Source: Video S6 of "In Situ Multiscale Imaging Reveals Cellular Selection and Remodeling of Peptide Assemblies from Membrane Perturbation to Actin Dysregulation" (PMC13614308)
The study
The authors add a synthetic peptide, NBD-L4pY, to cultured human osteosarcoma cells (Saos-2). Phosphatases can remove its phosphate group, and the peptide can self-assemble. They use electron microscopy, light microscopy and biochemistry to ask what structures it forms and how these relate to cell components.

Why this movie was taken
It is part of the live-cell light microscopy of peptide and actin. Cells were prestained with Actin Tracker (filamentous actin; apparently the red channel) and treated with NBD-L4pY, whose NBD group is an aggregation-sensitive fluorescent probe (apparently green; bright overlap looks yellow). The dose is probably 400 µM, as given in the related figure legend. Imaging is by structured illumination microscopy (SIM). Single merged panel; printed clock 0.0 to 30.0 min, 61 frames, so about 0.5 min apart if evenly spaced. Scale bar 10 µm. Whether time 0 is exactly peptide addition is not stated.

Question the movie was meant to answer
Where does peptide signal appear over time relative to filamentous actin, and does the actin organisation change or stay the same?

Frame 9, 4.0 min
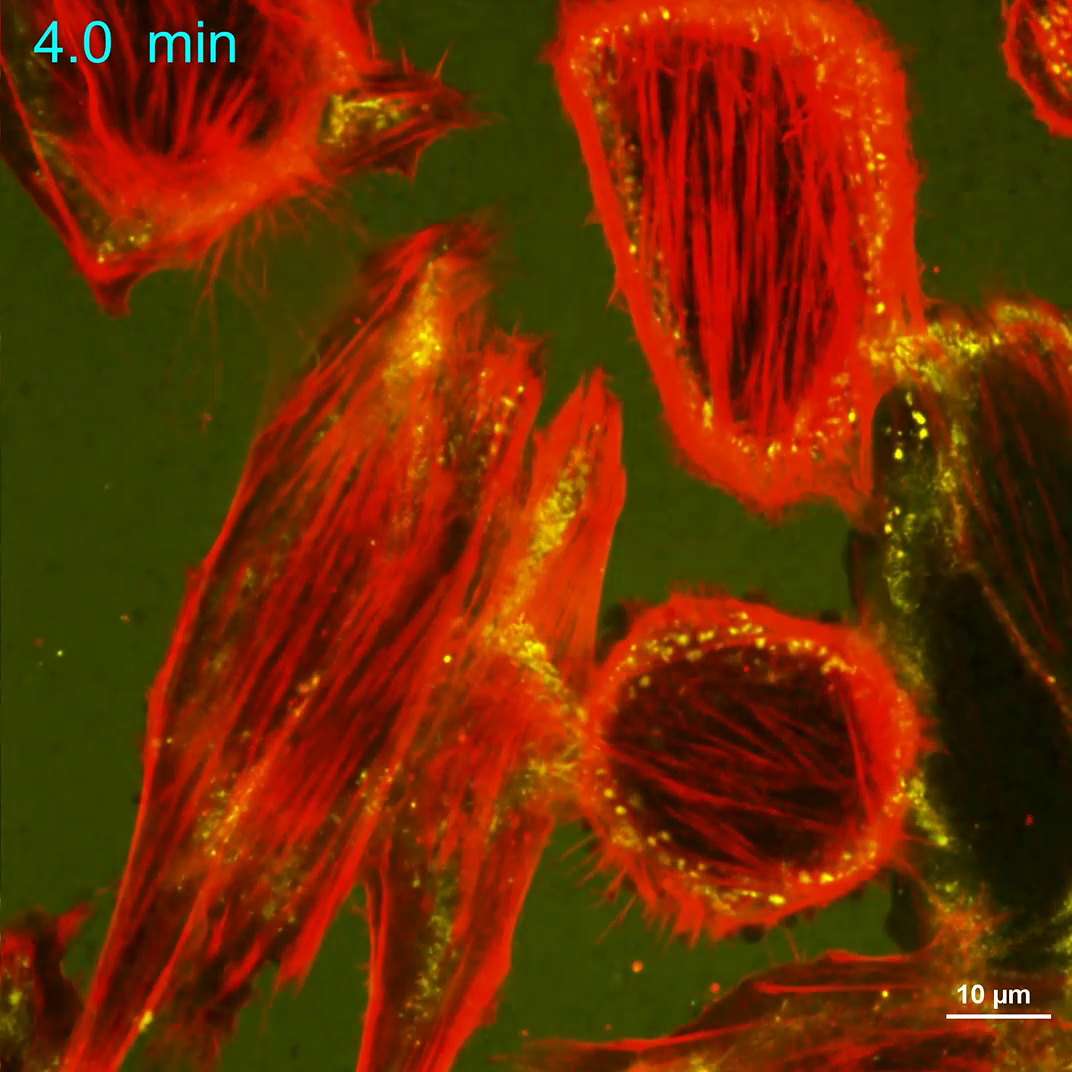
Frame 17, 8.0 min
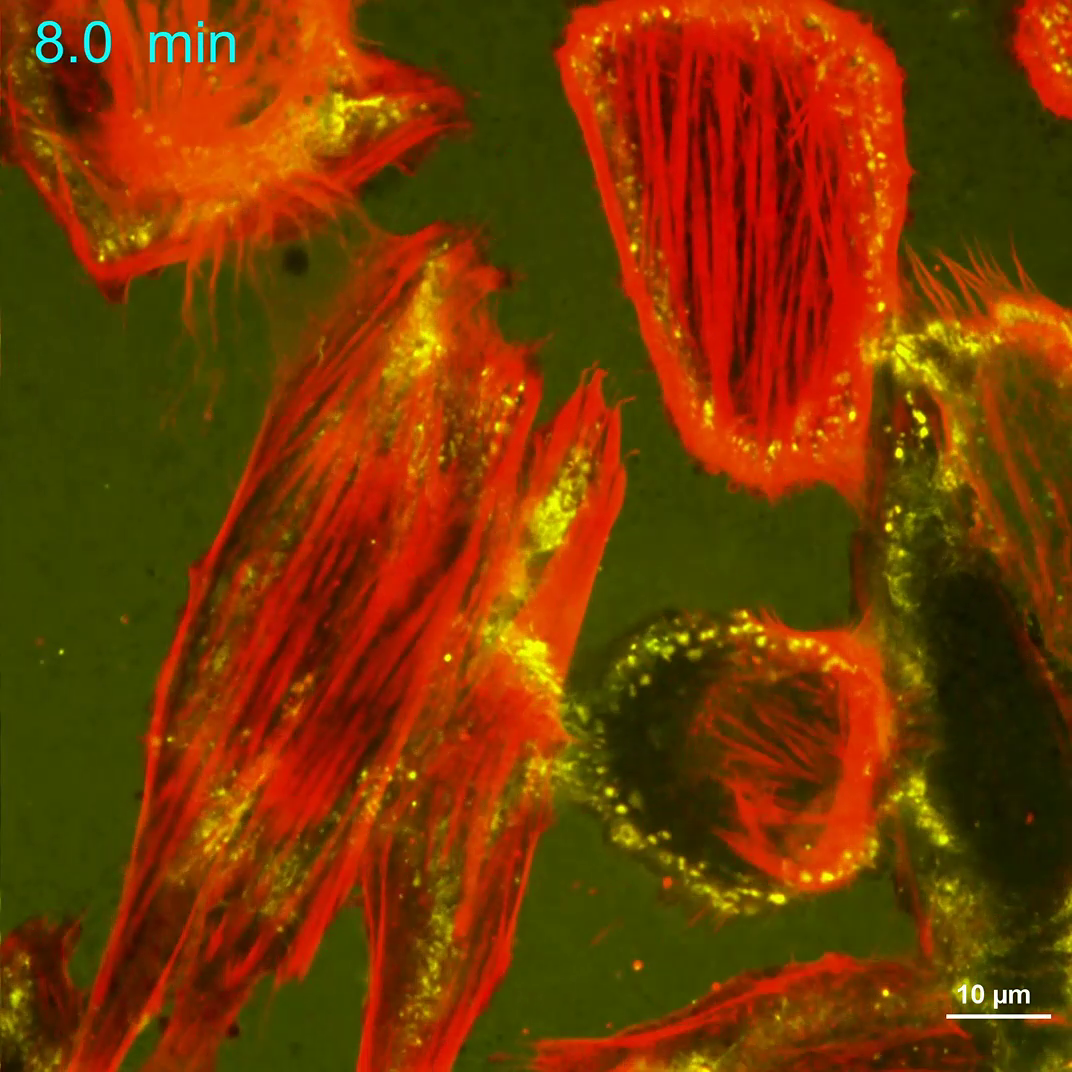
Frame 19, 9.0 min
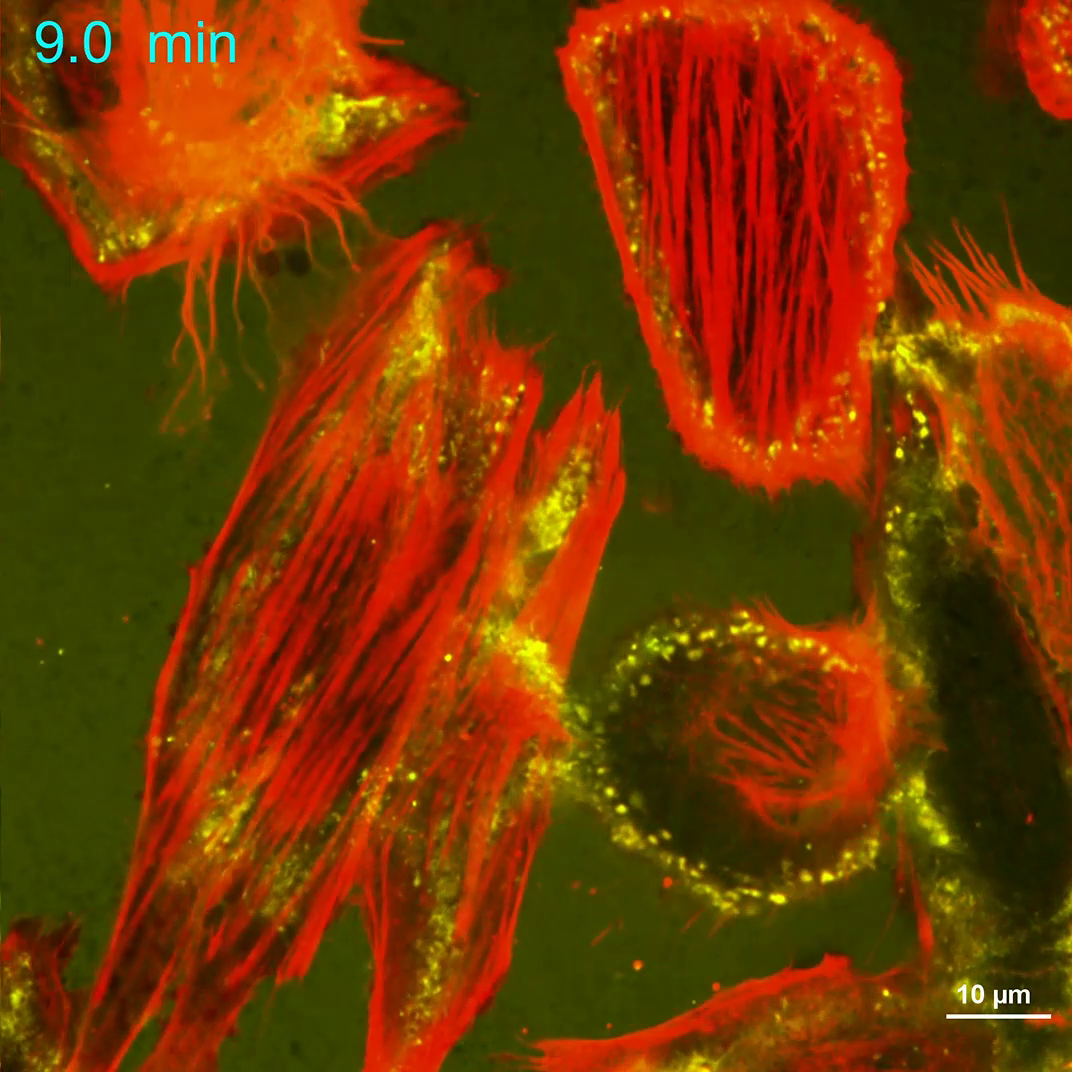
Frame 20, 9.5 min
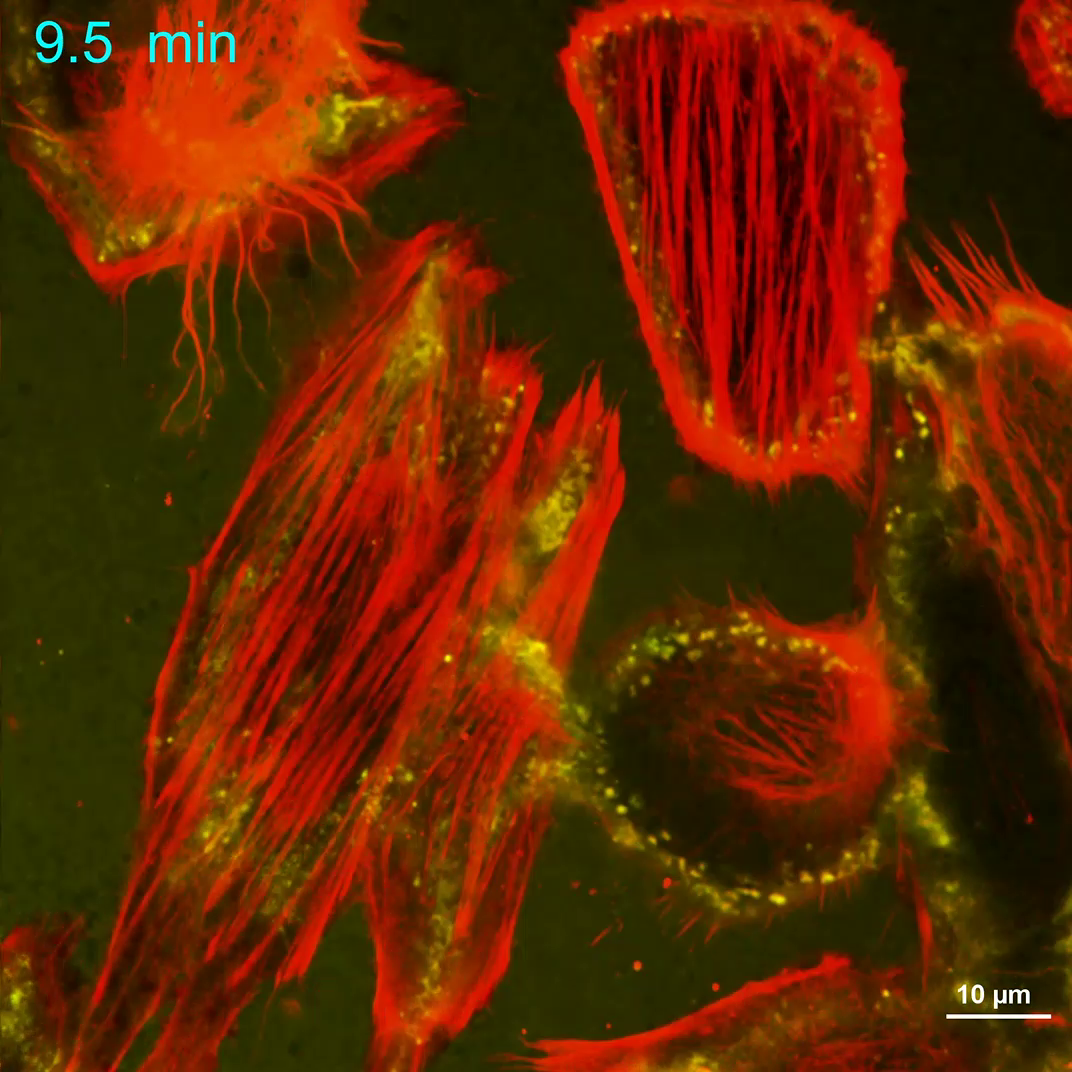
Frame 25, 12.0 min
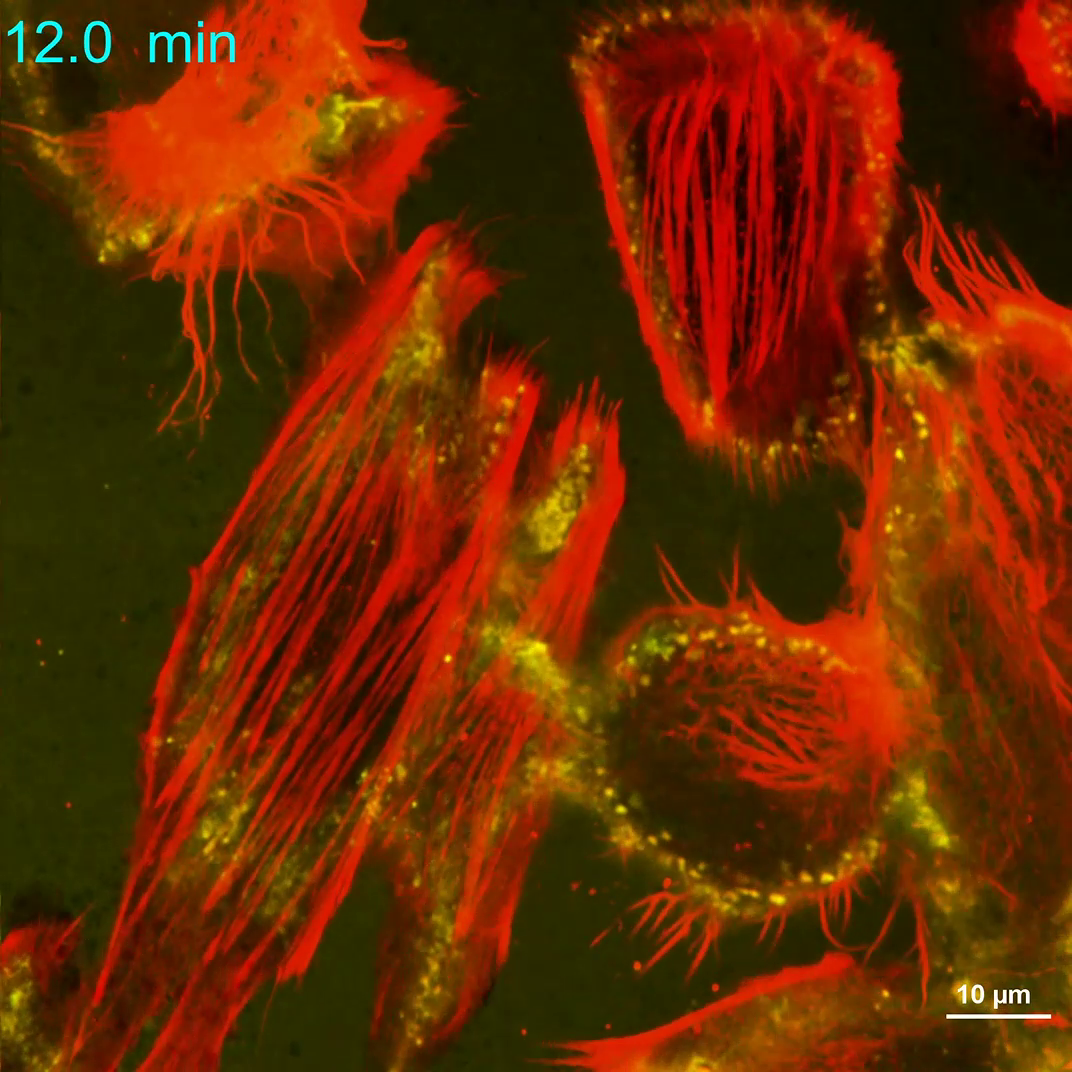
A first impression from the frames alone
Edge actin reappears in sequence, a few minutes after each cell's own collapse. Seen: the rounded cell loses its marginal actin between about 4.5 and 9 min, and a rim with spikes is visible just outside its puncta by 11-12.5 min. The upper cell loses its margin between about 11 and 13 min, and a similar rim with spikes is visible outside its puncta at 16-18.5 min. The lag is similar but the calendar time differs. Inference: a single refocus, display change or dye pulse would affect both cells together, so the stagger favours a cell-autonomous programme of detachment, bare membrane, then new cortex, as cortex regrowth under bleb membrane is known to do. The notes rated regrowth as weak evidence; the stagger strengthens it. It would mean the cells are still active after the collapse.

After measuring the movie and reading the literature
Actin edge collapses, then returns minutes later
In two of two cancer cells whose edges could be measured after adding a self-assembling peptide, the actin stain at the cell edge peeled away and about three minutes later a new rim with outward spikes appeared, at clock times 5.5 minutes apart; whether this is newly built actin is untested.

What cannot be decided comes first: this is one single-plane movie with an exchangeable actin stain, no untreated actin movie and no inhibitor. Whether the returning signal is newly built actin is therefore inferred.

What is seen is clear. In two of two cells measured at the rim, the marginal actin band peels inward as a moving edge and leaves a ring of peptide puncta around a nearly actin-free zone. A rim then appears just outside the puncta, with spikes. Half-loss is at 7.0 min in the rounded cell and 12.5 min in the upper cell; regain begins at 10.0 and 15.5 min. The lag is about 3 min in both and the ranges do not overlap. Five upper segments are partly cut by the image edge, but the ranges stand without them. A region of the left cell also loses and partly regains red with a similar lag, though at almost the same clock time as the upper cell. The stagger thus depends mainly on the rounded cell.

Two global changes fall at awkward moments. A large refocus- or display-like jump at 9.0-9.5 min meets the rounded cell's onset, and a smaller background dip at about 14-15 min meets the upper cell's. Neither explains the minutes-long rises: debris does not brighten at the first, and the rounded rim is almost flat during the second.

For new assembly: five of nine traced spikes lengthen progressively, up to about 2 µm/min, while one jumps, one is unclear and two traces failed. Seven of eight position tests do not match old filopodia; a control matches in four of four. In S7 one cell grows protrusions after collapse. Against: in-plane red in the rounded cell halves and fully returns, as dye transfer into a leaky cell could also give, and that would be staggered too. One edge matches its old outline, and some dashes look aligned by eye. I put real re-assembly at 0.6. A cell-wide or local trigger is not established.

The paper reports cortical actin loss by 15 min and filopodia by 30 min, but not this return, lag or stagger in the passages read; its Figure 4 could not be viewed, and Fig. S10 shows only 1 h. The nearest paper opened, on calcium-mediated actin reset, shows cortical actin lost and restored within about two minutes. This looks like a slower, peptide-induced case of that general kind, without any calcium evidence.

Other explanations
(1) Dye redistribution or uptake into leaky cells, relabelling faint existing actin: 0.22. For: rounded-cell red 103 to 56 to 108, field red 75 to 95, right cell ~7-fold gain; paper reports permeability at 5-15 min. It too would be staggered by cell. Against: progressive lengthening, mostly new positions, cells prestained and (for live imaging) medium replaced. (2) Focal plane or cell height: 0.12. For: refocus-like jump at the rounded onset; smaller change at the upper onset. Against: puncta stay visible in place, and the rise lasts minutes. A cell-specific height change is not excluded. (3) Display rescale or one medium pulse alone: <0.03; the cells differ by 5.5 min and debris does not brighten. (4) Old retraction fibres becoming visible: 0.05 as main cause; one leftover fragment is real, upper_L2 matches the old edge (r=0.63, above null), and round_BL outer band is borderline (0.42 against null 95% 0.42). (5) If regrowth is true, calcium reset, bleb-type cortex repair and altered actin regulators cannot be separated here.

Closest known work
Nearest opened: PMC5140269 (calcium-mediated actin reset): cortical actin falls within ~60 s and returns within about two minutes, in many mammalian cell types, also in cortex repair. Same: loss then return of cortical actin in a stressed cell. Left as new here: a peptide-induced peeling edge, ~3 min before onset and ~5 min half-to-half, partial recovery as rim plus spikes outside the puncta; no calcium data link the two. PMC13614308 (source, opened): reports loss and late filopodia as endpoints. Not opened, abstract openings only: PMC7817837 (cortex reassembly in retracting blebs), PMC12699424 (new cortex under a detached membrane), PMC6669444 (pore-forming toxin triggers actomyosin remodelling).

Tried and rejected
Global gain or drift as sole cause. Old filopodia as the main source (1 of 8 tests above null, 1 borderline). Dark-shadow test for earlier membrane spikes: green contrast about -4 to -10% in two of three boxes before the red returned, which would fit pre-existing membrane there, but blebs and cell bodies darken the same areas, so inconclusive. Green entry as a permeability clock: interior green rises at ~6.5-9 min (rounded) and ~12.5-14 min (upper), with the peeling rather than the regrowth, rising again in the upper cell at 17-18 min; confounded by thinning and background resets. The cell-wide trigger I first proposed is withdrawn: truncated segments and one non-significant cell.

